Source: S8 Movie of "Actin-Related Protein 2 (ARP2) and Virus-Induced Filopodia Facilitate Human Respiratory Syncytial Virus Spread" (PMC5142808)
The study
The authors use siRNA knockdown and microscopy to test whether ARP2, part of the actin-nucleating ARP2/3 complex, has a role in respiratory syncytial virus (RSV) infection of human lung epithelial A549 cells.

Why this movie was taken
It is the mock-infected, negative-control-siRNA condition in a set of confluent-monolayer movies that also includes ARP2 siRNA and infection with GFP-expressing RSV. The cells stably express LifeAct-TagRFP, which labels F-actin (red). Nuclei were labelled with the live DNA dye SiR-DNA (blue here, presumably a false colour). No virus was added, so no GFP is expected. Cells were transfected with siRNA 48 h before mock infection. Single panel, confocal, 63x objective, one image every 5 min. The caption says 24 to 48 h after mock infection; the printed clock (h:min:s) starts at 0 and reads 20:40:00 in the last usable frame. No scale bar is visible.

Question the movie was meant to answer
How do the cells, their F-actin and the monolayer behave over this period without virus and with ARP2 not targeted?

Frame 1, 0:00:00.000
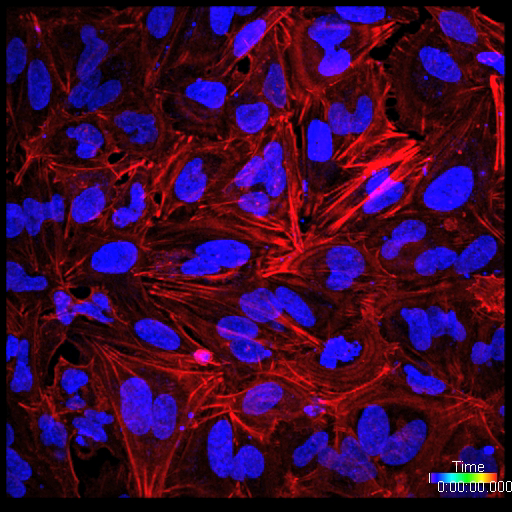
These A549 cells, a human lung epithelial line, form a nearly closed sheet in which each cell grips the substrate and its neighbours through contractile actin. In such cells, formins typically build the straight filaments that myosin II bundles into stress fibres, while ARP2/3 nucleates the branched networks that push lamellipodia forward. With ARP2 not targeted and no virus added, this movie sets the baseline for motility and actin turnover against which knockdown and RSV infection can be judged.

At the start the sheet is under tension: LifeAct marks thick parallel stress fibres, some converging on shared points at cell borders, probably adhesions where neighbouring cells pull on one another, and curved bundles sweep around some nuclei. The monolayer is not fully sealed. Small cell-free gaps remain, and cells bordering the upper one carry short actin spikes, which could be filopodia or retraction fibres; a still frame cannot separate them.

Below the centre, one nucleus is ragged and clumped inside a ring of curved bundles, so its cell is probably entering mitosis. Many other nuclei are lobed, paired or accompanied by small DNA fragments. Faulty mitosis, failed cytokinesis or simple crowding could each give these shapes, and the cancer line, LifeAct or the DNA dye could contribute. One small, round, actin-rich body containing DNA is probably a dying cell or its remnant, so uninfected does not mean free of stress.

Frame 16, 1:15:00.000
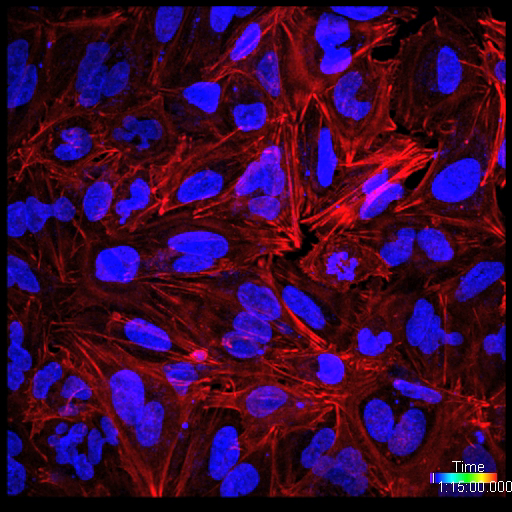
The sheet keeps remodelling as cells divide and move. The clumped nucleus below the centre goes through mitosis: its chromosomes aligned by about 10 min, separated by 25 min, and two daughter nuclei had re-formed by about 40 min. As it divided, the cell lost its curved actin bundles and pulled back; the gaps around it were widest at 15–20 min and nearly gone by 40 min as the daughters spread. Mitotic cells typically dismantle adhesions and stress fibres to build a contractile cortex. A neighbour now repeats the start of this cycle: its chromosomes are condensed and its margin has retracted, leaving a hole beside a stress-fibre convergence.

On the left, two lobed nuclei that began close together, possibly daughters of a recent division, parted, and one travelled past a neighbour's nucleus, so its cell probably crawled over or under that cell. The gaps there closed while the upper-right one persisted, consistent with ARP2/3-driven spreading, though these frames cannot identify the nucleator.

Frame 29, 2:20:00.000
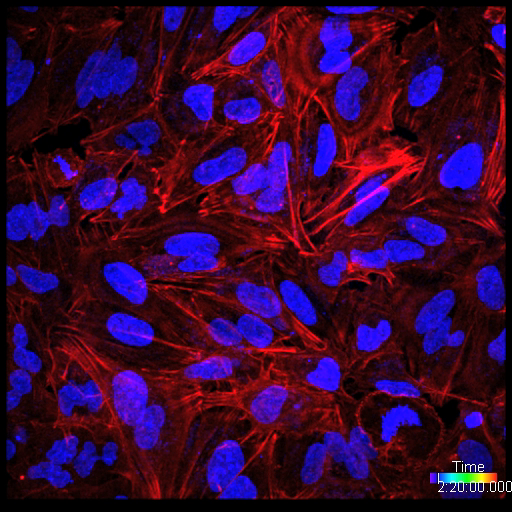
The sheet keeps dividing, and each mitosis briefly opens it. The neighbour right of the stress-fibre convergence aligned its chromosomes by 1:25 and split them by 1:50 into two compact masses in small, ragged daughters flanked by gaps. By 2:20 the daughters have re-formed nuclei and spread, largely closing the gaps. LifeAct is strong where they meet, probably cleavage-furrow actin being remodelled into a new contact.

At lower right, a binucleate cell enters mitosis with both nuclei together. They were still separate at 1:50, but by 2:00 their condensed chromosomes share one mass, now a broad, curved plate. Shared cytoplasm typically synchronises mitotic kinases. Its thick actin arcs have given way to a thin cortical ring as its margin retracts from neighbours. Binucleation fits earlier failed cytokinesis, though cell fusion is possible; the curved plate may mean incomplete alignment or extra spindle poles.

At upper left, a lobed-nucleus cell has also reached a metaphase-like plate, with a large gap opening beside it. Lobed or paired nuclei clearly do not prevent mitotic entry here.

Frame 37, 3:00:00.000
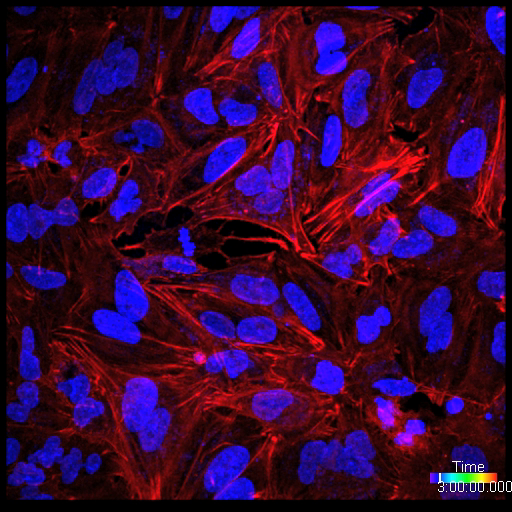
Mitosis again opens the sheet, now just left of the stress-fibre convergence. The upper of two closely apposed nuclei turned patchy between 2:35 and 2:45 as its chromatin condensed, and by 3:00 its chromosomes form a plate. Its cell's curved actin bundles disappeared while its edge withdrew, beginning near the convergence at about 2:40. Actin strands still span the new gaps, probably retraction fibres that could guide respreading. The nucleus just below stays in interphase, so it probably belongs to a different cell.

The upper-left cell separated its chromosomes by 2:40; its daughters have since re-formed lobed nuclei and closed most of the gap, with strong LifeAct between them.

The binucleate cell stayed condensed from 2:00 to at least 2:45, and its chromosomes separated only by 2:55. A spindle checkpoint delay may explain this. LifeAct now surrounds the masses, consistent with cortical contraction. Their uneven, lobed shapes could reflect multipolar segregation, but the number of daughters is unclear.

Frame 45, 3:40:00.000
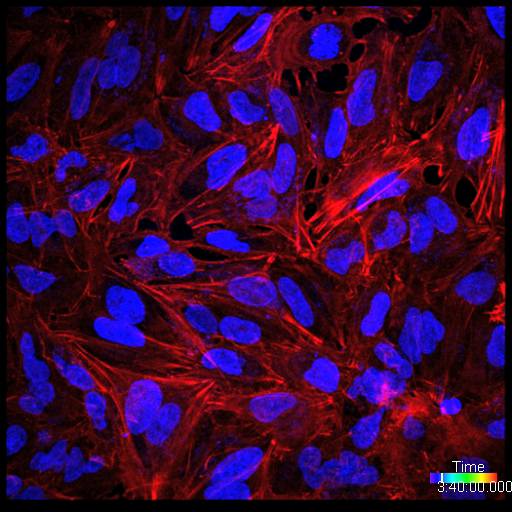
The binucleate cell at lower right has left mitosis without sorting its DNA into two equal sets. Its chromatin began decondensing by 3:15, and by 3:40 it has formed a large lobed nucleus, a teardrop-shaped nucleus below it and probably a small third one. Strong LifeAct between them fits cleavage-furrow actin. The teardrop tapers toward its large sister, perhaps held by a chromatin bridge. This strengthens the case for multipolar segregation, although overlapping cells hide how many daughters separated, and SiR-DNA with imaging light can itself cause anaphase bridges in other human lines (PMC10509460).

Left of the stress-fibre convergence, the chromosomes had separated by 3:10; two daughters have now re-formed nuclei and respread, shrinking the gaps.

Near the top, a cell with a bilobed nucleus is entering mitosis. Gaps opened beside it from about 3:05 and kept growing, before its chromatin became visibly clumped at 3:40. In HeLa cells, adhesions likewise begin to come apart in G2 (PMC6122981). The DNA signal here is near its ceiling, so mild earlier condensation could be hidden. Retraction fibres still tether its margin.

Round holes also opened around the interphase cell with dense stress fibres, so contractile pulling may open the sheet too.

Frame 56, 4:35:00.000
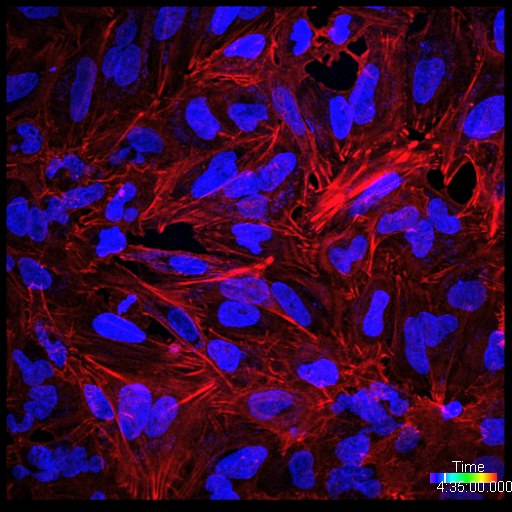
Three more cells enter or complete mitosis. Near the top, the bilobed-nucleus cell formed a metaphase-like plate by about 4:00 and separated its chromosomes between 4:10 and 4:25. Its daughters are now re-forming irregular nuclei, with LifeAct-rich processes between them. The adjoining gaps were widest around 4:10, then shrank by more than half by 4:35; the cell probably rounded out of the confocal plane before flattening again. At the lower-left edge, a cell aligned its chromosomes by 4:00 and split them by 4:10; its daughter nuclei were already filling out by 4:30.

At centre left, the upper of two apposed nuclei was still intact, with grainy chromatin, at 4:15. By 4:25 its DNA had collapsed into irregular clumps, fitting nuclear-envelope breakdown, and now forms a narrow plate as nearby actin thins and gaps open. The other nucleus stays in interphase, so these are probably separate cells.

Left of the stress-fibre convergence, the apparent daughters have moved apart and the gaps between them have merged rather than closed. Below, their neighbour has elongated, suggesting that migration and tension can outpace respreading.

At lower right, strong LifeAct between the abnormal mitosis products has dispersed, but their nuclei remain lobed.

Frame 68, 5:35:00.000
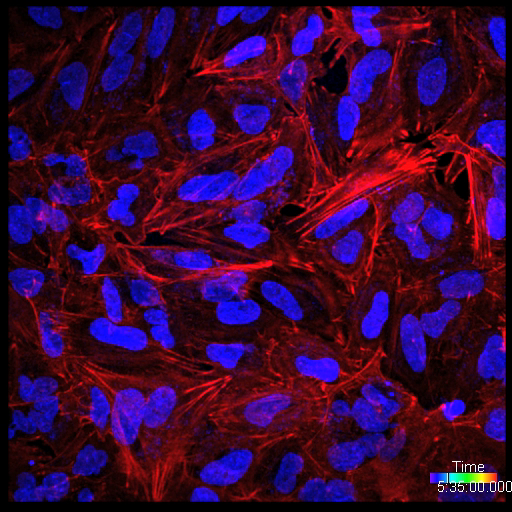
The centre-left cell completes chromosome segregation, and its daughters rejoin the sheet. The metaphase plate had separated into two compact masses by 4:45. Between 4:55 and 5:15 the DNA swelled as chromatin decondensed, leaving one smooth elongated nucleus and one lobed nucleus, so lobing can reappear after an apparently bipolar division. The adjoining interphase nucleus becomes notched where a daughter nucleus lies against it, probably from crowding, and the surrounding gaps close.

The slender cell beside them loses its long diagonal actin bundle by about 5:25 while its nucleus moves up past the daughters. Rear detachment and actomyosin contraction could explain this.

The persistent gap left of the stress-fibre convergence narrows in two steps, from 4:50 to 5:10 and again after a partial reopening at 5:20, as the bordering daughter's nucleus changes from blocky to three-pronged. Near the top, the daughters have spread apart and their gap shrinks while another cell's nucleus approaches it. Closure therefore probably combines respreading with neighbour migration. At the right, thick actin bundles still border and span gaps, so tension remains high. No new metaphase plate is evident.

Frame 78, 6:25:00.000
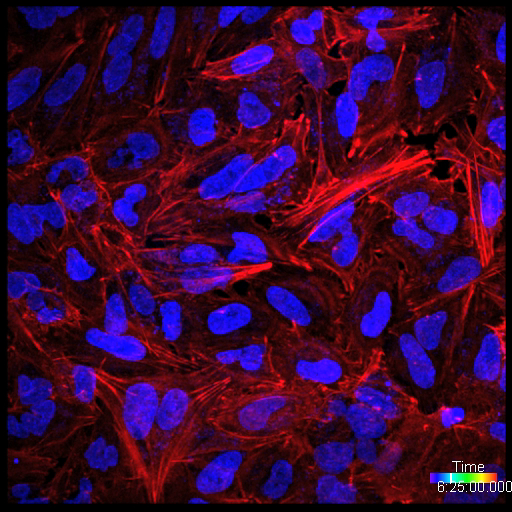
The sheet spends this interval moving and reshaping rather than dividing; no condensed mitotic plate is evident. Near the top, a cell's nucleus shifts toward the gap left by the earlier division, and that gap has mostly closed by about 6:00. Behind it, new holes open and a thin LifeAct-rich process stretches down to the stress-fibre cell, probably a trailing attachment under tension. Neighbour migration thus helps close one gap but appears to relocate the opening.

Nuclei also deform without dividing. The three-pronged daughter left of the stress-fibre convergence becomes compact by 6:00, while the nucleus right of it becomes notched by 6:25. The lobed centre-left daughter smooths into a bar over the same period. At the top edge, another nucleus narrows where actin cables cross it, consistent with mechanical compression. Crowding and actin load, and not only faulty mitosis, could therefore produce some of the lobed nuclei in this sheet.

Thick stress fibres persist at right while the gaps there change shape, so tension remains without complete closure.

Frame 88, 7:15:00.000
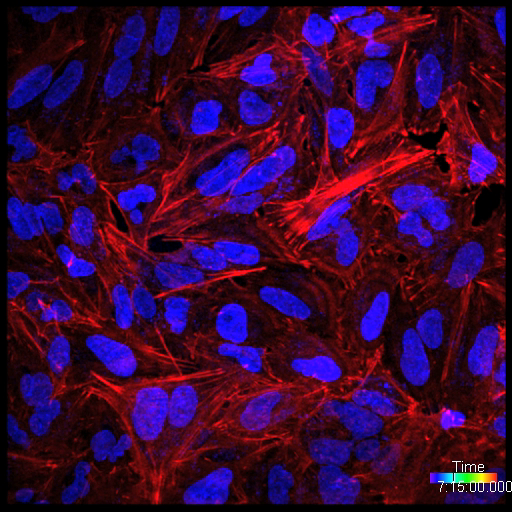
The sheet spends this interval migrating and pulling against itself, again without an evident mitotic plate. At the right, the cell with long parallel stress fibres loses that bundle between about 6:40 and 7:00 as its nucleus moves up toward the persistent gaps, and a large hole opens behind it from 6:50. Rear detachment followed by actomyosin recoil probably explains this: the cell advances toward one opening and leaves another.

At left, a hole appears by 6:40 as a nucleus and its surrounding actin move away, then narrows after 6:50. By about 7:05 the gap left of the stress-fibre convergence reopens at the tip of a fan of actin filaments, consistent with a junction or adhesion yielding under tension.

Nuclear shape tracks crowding as well as pulling. The centre-left daughter that had become a smooth bar is irregular and wedge-shaped again by about 7:00. A nearby interphase nucleus, notched since about 6:20, is clearly drawn into two lobes from 6:45 on as a larger nucleus settles against it. Neither cell divides, so lobing can come and go mechanically; actin runs below the pinched nucleus and is not concentrated at its waist.

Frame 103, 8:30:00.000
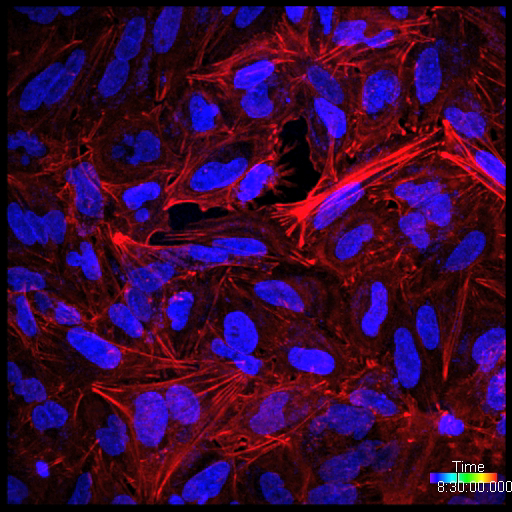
A cell between the central hole and the stress-fibre convergence loses its grip and turns a small opening into a large tear. Until 7:50 its elongated nucleus lies in a stretched sheet; at 8:05 its lower-left side has let go, a wide hole opens there at once, and the nucleus has shifted up and right, shortened and crumpled, beside intense LifeAct. By 8:10 it has swung back toward its neighbour's nucleus, the lower-left hole is smaller, and a second opening forms at the upper right, lined by spiky actin processes and still enlarging at 8:30. The likely sequence is adhesion failure on one side, recoil toward the remaining anchor, then failure there; the spikes are probably retraction fibres. Mitotic rounding is an alternative, since gaps preceded visible condensation in an earlier cell, but no plate is visible yet.

Closure proceeds elsewhere. The hole behind the migrating right-hand cell is mostly filled by 7:30, and the persistent upper-right gaps shut by about 8:05, so even long-lasting openings are reparable. The convergence's thick bundle survives the tear, so its anchorage holds. A compact DNA body appears at lower left by 8:20, possibly mitotic or dying.

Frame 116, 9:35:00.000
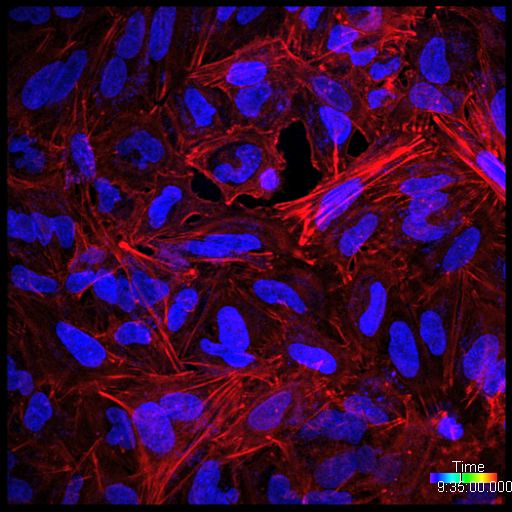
A cell near the upper right divides while the torn cell probably dies. The upper-right cell's grainy chromatin becomes patchy by 8:40 and forms a plate by 8:50–9:00. By 9:35 it has two small daughter nuclei with strong LifeAct between them, fitting late cytokinesis. Gaps open as it condenses; the one between the daughters largely refills, but the one beside the stress-fibre convergence stays open.

The torn cell's nucleus instead shrinks steadily into a smooth, round, dense body without forming a plate, so the mitotic rounding I considered now looks unlikely. Detachment may have triggered anoikis, or death may have caused the detachment. Its neighbour's nucleus bends into a crescent by 9:25–9:35, facing away from the body, around a dark region that could be a vacuole, while its actin-rich margin reshapes the adjoining hole. Engulfment is possible but not shown.

At left, overlapping nuclei separate and others crowd together beneath the actin focus, consistent with cells crawling over one another. The compact lower-left DNA body disappears by 8:50, leaving its fate unresolved.

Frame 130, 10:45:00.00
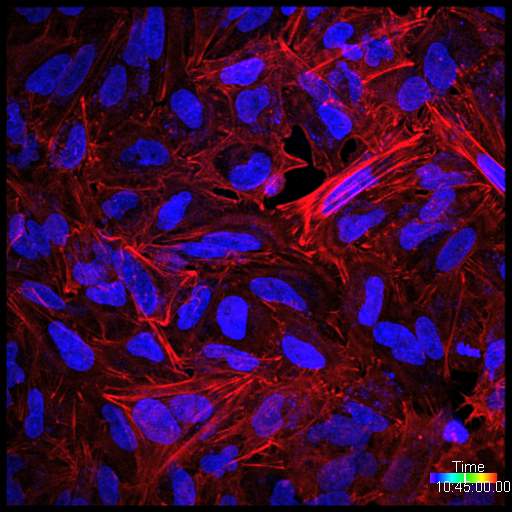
Tension in the sheet is being released at several anchors, and cell shapes follow. At the left actin focus, the long diagonal bundle running down from it breaks up by about 10:10. Filaments there look wavy, as if slackened, before an angular actin-rich edge forms lower down and the nucleus between stretches toward the focus. The tether from the stress-fibre cell to the cell above is thinned by 10:20 and gone by 10:30, and that cell's tapered nucleus becomes oval, further support for reversible, force-driven nuclear shape.

The torn cell's dense nucleus dims by 10:10 yet stays at its neighbour's edge, fitting DNA degradation or dye loss; engulfment remains unproven. The neighbour extends an actin-rimmed protrusion into the large hole, which shrinks, while its crescent nucleus fills out.

At lower right, another cell enters mitosis: condensed, ragged chromosomes appear by 10:30–10:35 and form a small, uneven plate by 10:45. A gap with spiky actin, probably retraction fibres, opens just below, so wound closure and mitotic opening continue side by side.

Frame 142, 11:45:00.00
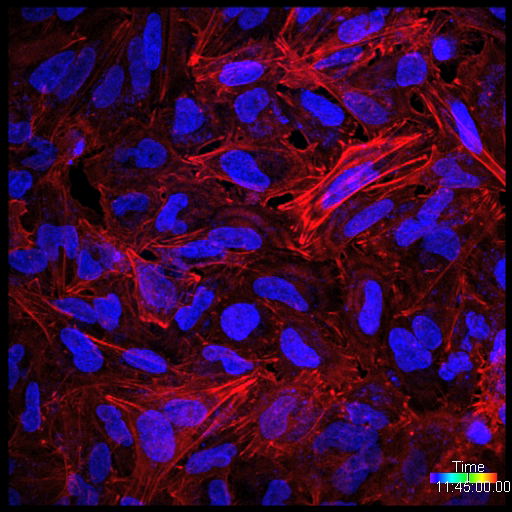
The sheet seals its central tear while tension and probable cell death open another. The torn cell's fading body is no longer distinct, and the large hole shrinks sharply between 11:15 and 11:25 as the neighbour spreads across it, leaving small gaps. That neighbour's crescent nucleus is now a smooth oval, so the bend was reversible; the body's fate remains unproven.

At the left actin focus, the bundle anchoring the cell's lower corner disappears between 11:25 and 11:35, and its stretched nucleus promptly widens, as expected if a compressive load was released. Over the same interval a hole opens above the focus, where stress fibres had run. The cell bordering it had already shrunk its nucleus to a dense body by 11:05, now a small remnant, so death probably weakened that anchorage.

At lower right, the mitotic cell's chromosomes separate by about 11:05 and form two lobed nuclei with small DNA pieces between them, suggesting imperfect segregation, while the gap largely refills. Near the upper right, a nucleus becomes small and round beside new holes; mitotic entry or death could explain it.

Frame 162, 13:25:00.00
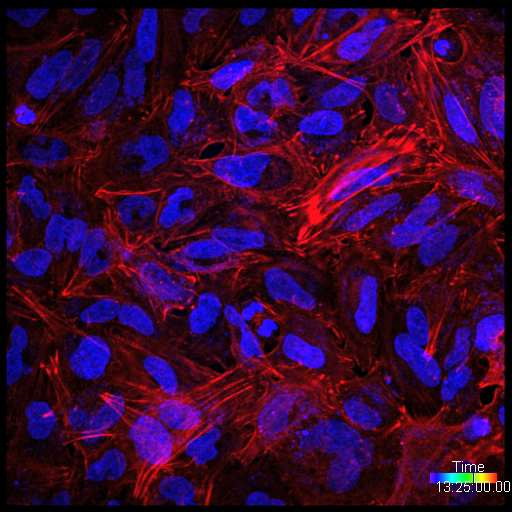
The sheet repairs one hole while another division opens the centre. The gap above the left actin focus shrinks steadily, closes by about 12:25 and stays shut as the dead cell's DNA remnant fades nearby.

In the centre, a round nucleus still intact and grainy at 12:35 gives way to a ragged, metaphase-like plate by 12:50, with gaps around its cell that are widest at about 12:55. The chromosomes have separated by 13:10, and by 13:25 LifeAct lies between two compact masses, probably furrow actin, as the opening shrinks. Meanwhile a neighbour's nucleus swings upright and moves into the space, and the strong actin bundle beside it splays into thinner fibres. Loss of the rounding cell's anchorage probably redistributed tension.

Near the upper right, the small round nucleus never forms a plate and is now lumpy inside an actin-rimmed dark space, so death is likelier than mitosis. At the left edge another nucleus collapses between 12:40 and 12:45 into a small, dense, lumpy body that does not divide, probably a further death. Several interphase nuclei curve around dark regions, possibly vacuoles, which could be another cause of nuclear lobing.

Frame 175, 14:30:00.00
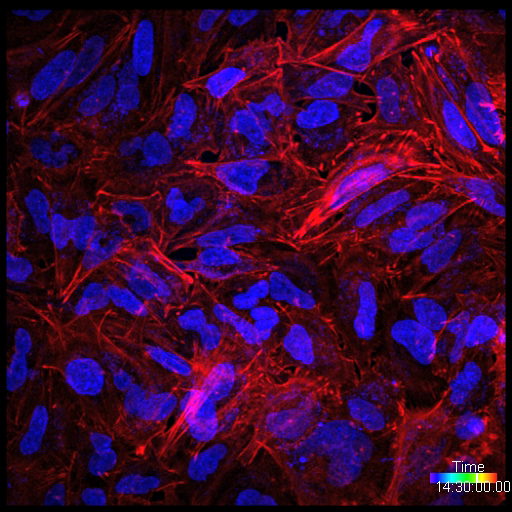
The lower-left cell with two closely apposed nuclei, or possibly two overlapping cells, loses its anchors in turn. Its left-hand actin fans begin pulling in at about 13:35, and small spike-edged holes open there by 13:45 but largely fill by 14:00. Both nuclei then line up beneath the remaining diagonal stress-fibre bundle. A hole appears at that bundle's lower flank by 14:10; by 14:30 the bundle is shorter and steeper, and the nuclei have shifted toward its upper end. Loss of one adhesion probably loads the others until they slip, with myosin contraction drawing the cell body along.

In the centre, the division finishes: the compact masses swell into lobed, then elongated nuclei, and the gap closes as the daughters respread. A neighbour's nucleus becomes two-lobed without dividing.

Beside the left actin focus, a hole opens by 14:20 as a thick actin bundle forms along its border, probably a tension cable. The upper-right DNA body shrinks to a small remnant and its dark surround disappears, strengthening the case for death.

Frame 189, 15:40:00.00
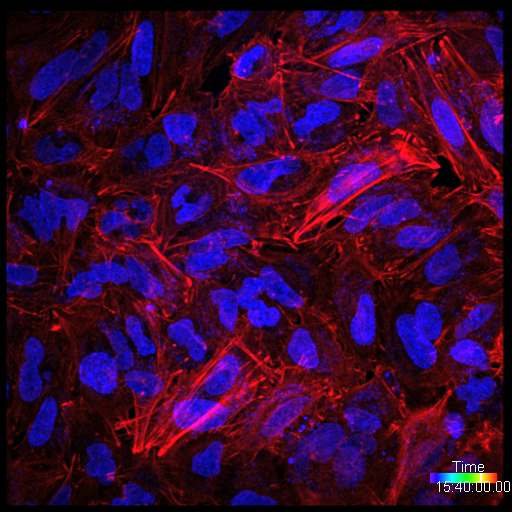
The sheet spends this interval releasing and rebuilding anchors, with no clear mitotic plate. The lower-left cell with paired nuclei, which I described as slipping from its anchors, now regrips. By 14:55 it extends an actin-rich point up and right, with a small hole beside it; by 15:40 parallel stress fibres span a broader cell and its nuclei sit farther apart. The adjacent elongated nucleus, joined to its actin at 14:40, shortens by 15:05, probably as a tether lets go.

At the left actin focus, the diagonal bundle is lost between 14:40 and 14:55 and the nucleus beneath it shifts upward, consistent with recoil. The thick border bundle persists while the hole beside it closes by about 15:30.

Near the top, a cell withdraws, opening a large hole by 15:05. Its nucleus is now small and curved within a spiky, actin-rich margin; detachment, early death or mitotic entry are all possible. Another hole opens at the right tip of the stress-fibre cell, whose nucleus widens as its fibres separate.

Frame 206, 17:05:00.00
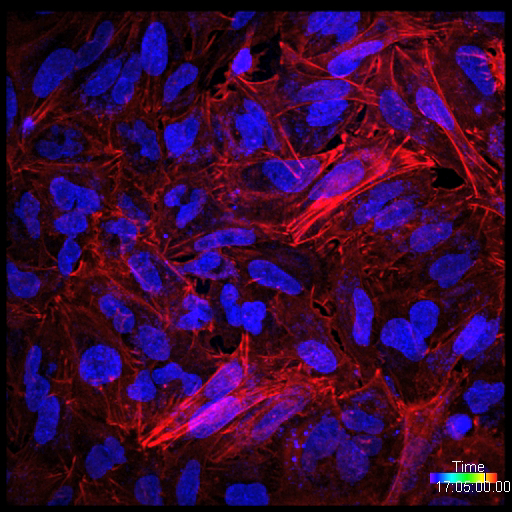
The left and central sheet redistributes its grip on the substrate, with no clear mitotic plate. The paired-nuclei cell keeps the stress fibres it rebuilt but loses an anchor: its steep left bundle persists to 16:50 and is gone by 17:05. The remaining fibres converge on one lower-left point and both nuclei stretch along them, as expected if one adhesion now carries more load.

Beside the left actin focus, a hole opens by 15:55 and closes by about 16:20 as neighbouring nuclei move. The diagonal bundle rebuilt there breaks up between 16:50 and 17:05. As it goes, a second hole opens near its lower end and one present since 16:20 widens. Between them, a nucleus that was smooth at 16:10 is now crumpled within spiky actin, probably after losing attachments.

The withdrawn cell near the top shrinks its nucleus to a small, dense body without forming a plate, and a new hole opens beside it by 16:50. Detachment with early death now looks likelier than mitosis.

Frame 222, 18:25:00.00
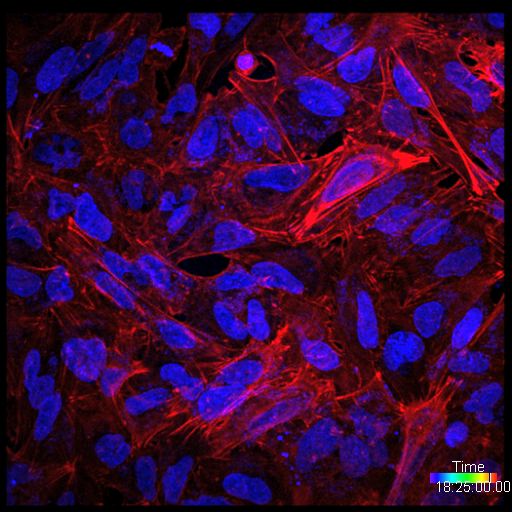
The paired-nuclei cell loses the lower-left anchor on which its stress fibres had converged. The bundle holds to 17:30 but has splayed by 17:45, and both nuclei become broader and shift up and right by 18:25, consistent with an overloaded adhesion failing.

Beside the left actin focus, crowded cells sort themselves out after the earlier bundle broke. The lower hole closes by about 17:30, and by 18:00 long parallel stress fibres span the group, with nuclei aligned along them. From about 17:35 a slit above widens into a smooth, lens-shaped hole whose actin-rich, arched edges suggest tension along its rim. One nucleus squeezes across its round neighbour between 18:00 and 18:25, so its cell probably crawls over or under; the round nucleus is then lobed, fitting contact deformation.

Near the top, a nucleus rounds by 18:00, has ragged condensed chromosomes by 18:10 and forms a plate by 18:25 as gaps open. The withdrawn cell beside it is now a dense, round DNA body ringed by actin, strengthening the case for death. At the upper-right edge, LifeAct brightens strongly from about 17:30 along a ragged margin pierced by small holes, so a cell there is probably contracting or retracting.

